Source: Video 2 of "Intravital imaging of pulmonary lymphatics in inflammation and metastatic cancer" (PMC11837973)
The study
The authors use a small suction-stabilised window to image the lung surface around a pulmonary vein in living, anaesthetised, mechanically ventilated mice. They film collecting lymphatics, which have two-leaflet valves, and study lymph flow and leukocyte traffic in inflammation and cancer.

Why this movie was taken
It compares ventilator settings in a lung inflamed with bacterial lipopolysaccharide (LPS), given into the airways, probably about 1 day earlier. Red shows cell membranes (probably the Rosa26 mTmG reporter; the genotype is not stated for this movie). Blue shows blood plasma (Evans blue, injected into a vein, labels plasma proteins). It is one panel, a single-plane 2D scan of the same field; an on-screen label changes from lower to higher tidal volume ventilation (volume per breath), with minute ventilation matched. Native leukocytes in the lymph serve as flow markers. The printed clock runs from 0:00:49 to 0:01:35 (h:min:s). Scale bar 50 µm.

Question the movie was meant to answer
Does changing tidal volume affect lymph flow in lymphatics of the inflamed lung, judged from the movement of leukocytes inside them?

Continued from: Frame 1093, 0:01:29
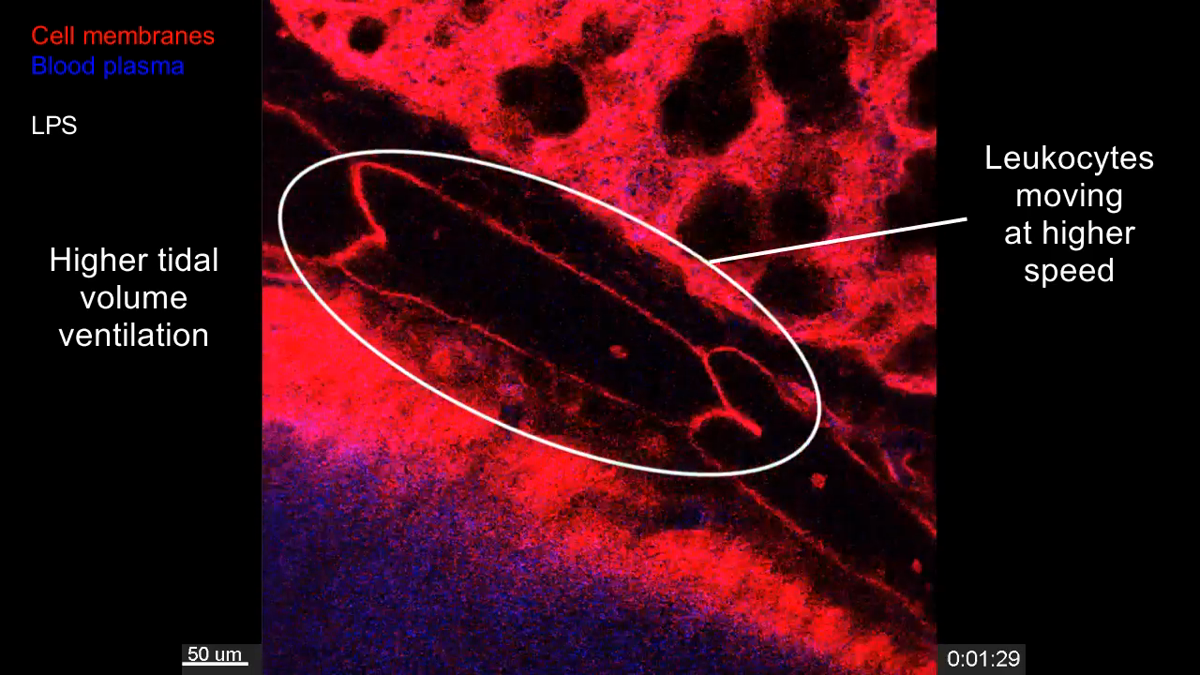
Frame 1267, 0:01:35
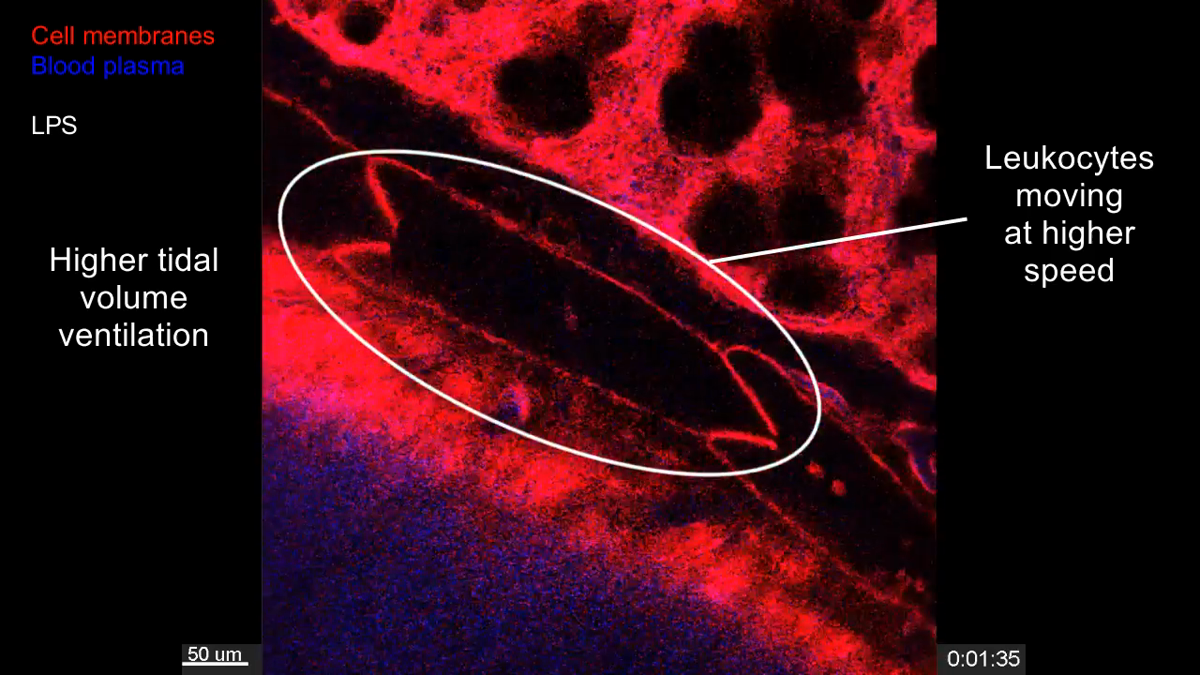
Larger breaths continue to move lymph forward, and the downstream valve passes leukocytes. At about 0:01:30 a cell moves down the funnel between its leaflets and lies between the parted tips; a tenth of a second later a similar cell is about 40 µm beyond. Within the last breath, a cell just upstream of this valve gains ground, slips back about 10–20 µm while the leaflets are joined, and then disappears from the segment. A fraction of a second later, round leukocytes appear just beyond the leaflets, and two travel together from about 20 and 40 µm to about 35 and 55 µm past the tips. This order also fits exit through the valve, although that last crossing is not captured.

As they advance, the downstream leaflets straighten with tips barely touching or slightly parted, and the upstream tips end about 17 µm apart, so forward pressure probably acts along the whole segment. A dimmer cell inside it barely advances, perhaps in slower lymph near the vessel's roof or floor. The calibre again holds.

Overall, the movie supports faster, breathing-linked, valve-rectified flow with larger breaths, but it lacks a return to low volume and covers a single vessel.

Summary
A thin-walled collecting lymphatic, tethered to breathing lung beside a pulmonary vein, carries lymph and leukocytes through two bileaflet valves pointing the same way. Breathing probably creates pressure swings along it, and the valves turn part of each swing into forward transport.

At lower tidal volume (0:00:49 to about 0:01:08), the vessel moved 20–30 µm with the tissue. The upstream leaflets alternately met and parted; the downstream leaflets were mostly joined but briefly parted by about 10 µm. Lymph was not still: a leukocyte passed the upstream valve at 0:00:55, another passed the downstream valve at 0:00:56 and drifted on at about 10 µm/s, only a few micrometres per breath.

At higher tidal volume, tissue swings reached about 90 µm. Leukocytes surged about 40–55 µm, slipped back 10–30 µm, and gained about 25–50 µm in the breaths followed, or roughly 35–55 µm/s. Both valves met near peak inflation, and the downstream leaflets parted by 15–20 µm during deflation, when cells were seen between or just past them (0:01:09, 0:01:19, 0:01:30). Calibre stayed near 80 µm, so strong local squeezing is unlikely to be the main drive. Plane shifts with breathing limit confidence in valve state.

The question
Partly answered. Larger breaths were associated with roughly four- to five-fold faster net leukocyte movement, not with a change from no flow to flow. The kymograph agrees on timing: the sampled lumen is nearly free of cell-like spots until about frame 507 (0:01:08), then shows them repeatedly, alongside slower, larger breathing cycles.

The change is clear, but its cause is less so. Few cells marked flow at lower volume, the order was one-way, and one vessel was filmed. Matched minute ventilation also means that breathing rate changed with breath size. The same paper's Video 1 labels flow in an LPS-treated lung as not dependent on ventilation, so larger breaths may add to another drive, such as a raised lymph load or pulsation from heart and vessels. A return to lower volume, ventilator pauses in this vessel and replicate mice are needed.

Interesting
1. Leukocytes became more numerous as well as faster. Larger breaths may flush cells from upstream lymphatics or increase their entry. The increase is clear in this plane, but cells appear in the empty segment too abruptly to be traced, so an edit or plane shift at the switch could hide a delay. Continuous 3D counts through repeated switches, with labelled leukocytes delivered to the airways, would test this.

2. The valves behaved differently. The upstream tips were parted in about 70% of sampled frames at both settings, while the downstream tips were parted in about 5% at lower and a third at higher volume. The downstream valve may need more pressure to open, and the backslip at higher volume could reflect lymph moving before closure, leaflet bulging or leakage. Fast volumetric imaging of leaflets and tracer beads, gated to airway pressure, would separate these.

3. Evans blue stayed sparse in the lymph despite LPS. Plasma protein may not yet have reached this vessel, leakage may be modest here, or leukocyte-rich lymph may drain a different region. Confidence is low, because dye timing is unknown. Time-resolved imaging of intravenous and airway tracers of different colours would test this.

